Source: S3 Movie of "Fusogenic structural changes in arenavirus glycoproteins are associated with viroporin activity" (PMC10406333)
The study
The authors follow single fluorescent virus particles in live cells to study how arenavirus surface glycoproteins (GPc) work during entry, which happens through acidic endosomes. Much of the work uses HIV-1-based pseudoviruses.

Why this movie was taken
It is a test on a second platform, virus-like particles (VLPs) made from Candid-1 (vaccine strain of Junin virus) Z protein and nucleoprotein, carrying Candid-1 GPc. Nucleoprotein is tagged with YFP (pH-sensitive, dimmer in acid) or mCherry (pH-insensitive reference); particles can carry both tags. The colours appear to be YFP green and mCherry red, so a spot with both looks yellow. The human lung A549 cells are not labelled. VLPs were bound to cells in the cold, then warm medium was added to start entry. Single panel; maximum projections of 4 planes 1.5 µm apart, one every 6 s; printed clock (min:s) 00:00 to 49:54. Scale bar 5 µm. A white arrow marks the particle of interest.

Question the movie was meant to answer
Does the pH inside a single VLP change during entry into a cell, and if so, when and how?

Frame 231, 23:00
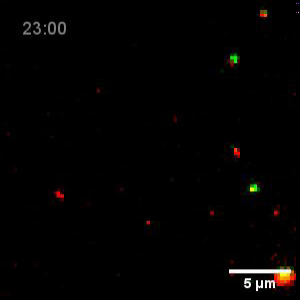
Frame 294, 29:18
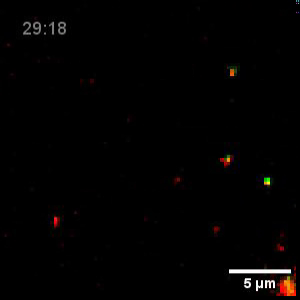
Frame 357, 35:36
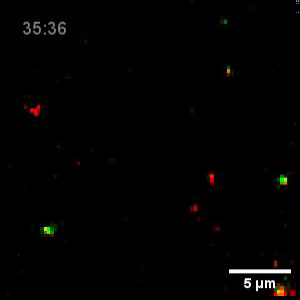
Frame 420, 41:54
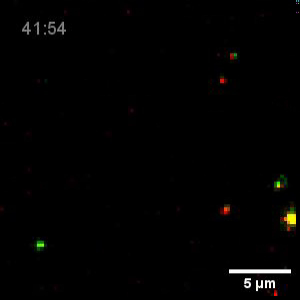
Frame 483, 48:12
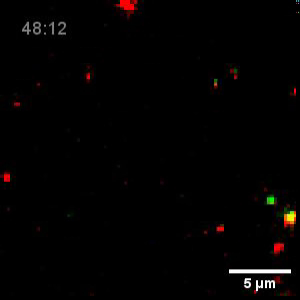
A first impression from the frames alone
Interior of the acidified particle re-neutralizes in one 6 s step after about 21 min in acid, yet the particle stays one compact spot. Seen: NP-YFP is absent at 32:30, back at 32:36 near its level before acidification, and still strong at 35:36, on a spot that keeps NP-mCherry and moves less than 1 µm. Known: YFP is dim in acid, and a fusion pore to cytosol restores it. Inference: GPc opened a pore large enough for fast proton equilibration but not for immediate nucleoprotein escape. The long wait in acid suggests that low pH alone was not the limiting step. Sudden neutralization of the endosome is not excluded.

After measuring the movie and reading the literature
Virus particle interior suddenly loses its acidity
One virus-like particle whose interior slowly turned acidic inside a cell becomes neutral again almost entirely within a single 6-second frame, which is the event the paper made this movie to show, has already plotted, and reads as membrane fusion.

What is missing comes first: this VLP has no lumen pH sensor, no free content marker and no fusion-dead control, and none can be added from these files. The pore is therefore inferred, not seen.

The event is real in 1 of 1 arrowed particle. Its YFP fades gradually from about 10 to 16.5 min, and it then stays red through two fast runs that can be followed by eye. Between 32:30 and 32:36 YFP jumps from a 666-1397 range to 14838, then stays at 16023-20254 for the next 19 frames. mCherry is kept (median 9621 before, 11746 after), and the YFP/mCherry ratio returns from 0.11 to 1.53, against 1.40 early in the movie. None of 3 tracked neighbours makes a lasting step then, although one flickers green for single frames. Earlier measurements with a faulty mask understated the recovery and are replaced. The particle wanders up to 1.7 um in the stated window, more than the first reader said, and is fully dim for about 16 min rather than 21, because acidification is slow.

The natural reading is a fusion pore joining an acidic interior to neutral cytosol. In the one comparable pseudovirus movie, S1, the return is also a single-frame step and coincides with loss of free mCherry; influenza movie S2 loses mCherry without quenching. Neutralisation or rupture of the whole endosome remains possible. The claim that the pore was too small for nucleoprotein is not supported, since nucleoprotein bound in ribonucleoprotein would remain a spot whatever the pore width. The inference from the long wait is plausible but rests on one particle.

The paper reports all of this. The S3 legend gives the times, Fig 2B plots the particle, Fig 2C-E adds three glycoproteins, S3 Fig counts events, and the rebuttal explains the unresolved speed by a pore to the cytoplasm. The group's 2022 paper analyses lag times and small pores in Lassa pseudoviruses. Nothing in the flagged finding is new.

One leftover lies partly beyond the plotted 40 min: both tags fade and the spot is gone by about 48 min after nearly flat mCherry in acid. A red neighbour loses about a fifth of its mCherry, but another unfused neighbour loses 59%, so the fade is not shown to follow from fusion. It is a weak lead, n=1, and departure from the imaged planes would look the same.

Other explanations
1. Lumen neutralises or particle recycles, no fusion: about 0.07. For: ASLV pH-sensor returns were read as recycling (PMC3024281). Against: those were transient and commonly partial; this one is a one-frame, full-ratio return that lasts minutes. Not excluded.
2. Endosome rupture or leak: about 0.03. Would give the same trace; no evidence seen, no test available.
3. A green particle lands on the red one: under 0.01. None nearby in frames 318-326; the authors' trace is the same.
4. Focus, scaling or splice artefact: under 0.01. mCherry kept, 0 of 3 neighbours step, no near-duplicate frames.

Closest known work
Nearest: PMC10406333 (source, opened): same particle, event and reading; nothing in the flagged finding is left as new.
PMC9410554 (opened): LASV pseudoviruses in DF-1 cells; YFP dequenching marks small pores, with instant, delayed or absent mCherry release, and quenching-to-dequenching lag times. Differs: HIV-1 platform with free mCherry.
PMC3024281 (opened): ASLV long-lived small pores, and pH-sensor recovery read as recycling. Differs in virus and sensor.
PMC3764215 (opened): flavivirus fusion minutes before nucleocapsid delivery. Differs in virus and lipid-dye assay.

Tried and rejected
A check backward track lost the particle before about frame 190; replaced by waypoints. Checks masked bright particle pixels, understating YFP after the step; a check neighbour boxes were misplaced; both replaced by a check. A check neighbour tracks started off target; also replaced by a check, where the right-hand track still jumps to a bright aggregate after 40 min and is not used there. A screen for other abrupt returns gave 46 clusters, mostly arrivals, and could not separate return from arrival; one was viewed and unresolved. The frequency in this field is therefore unmeasured.

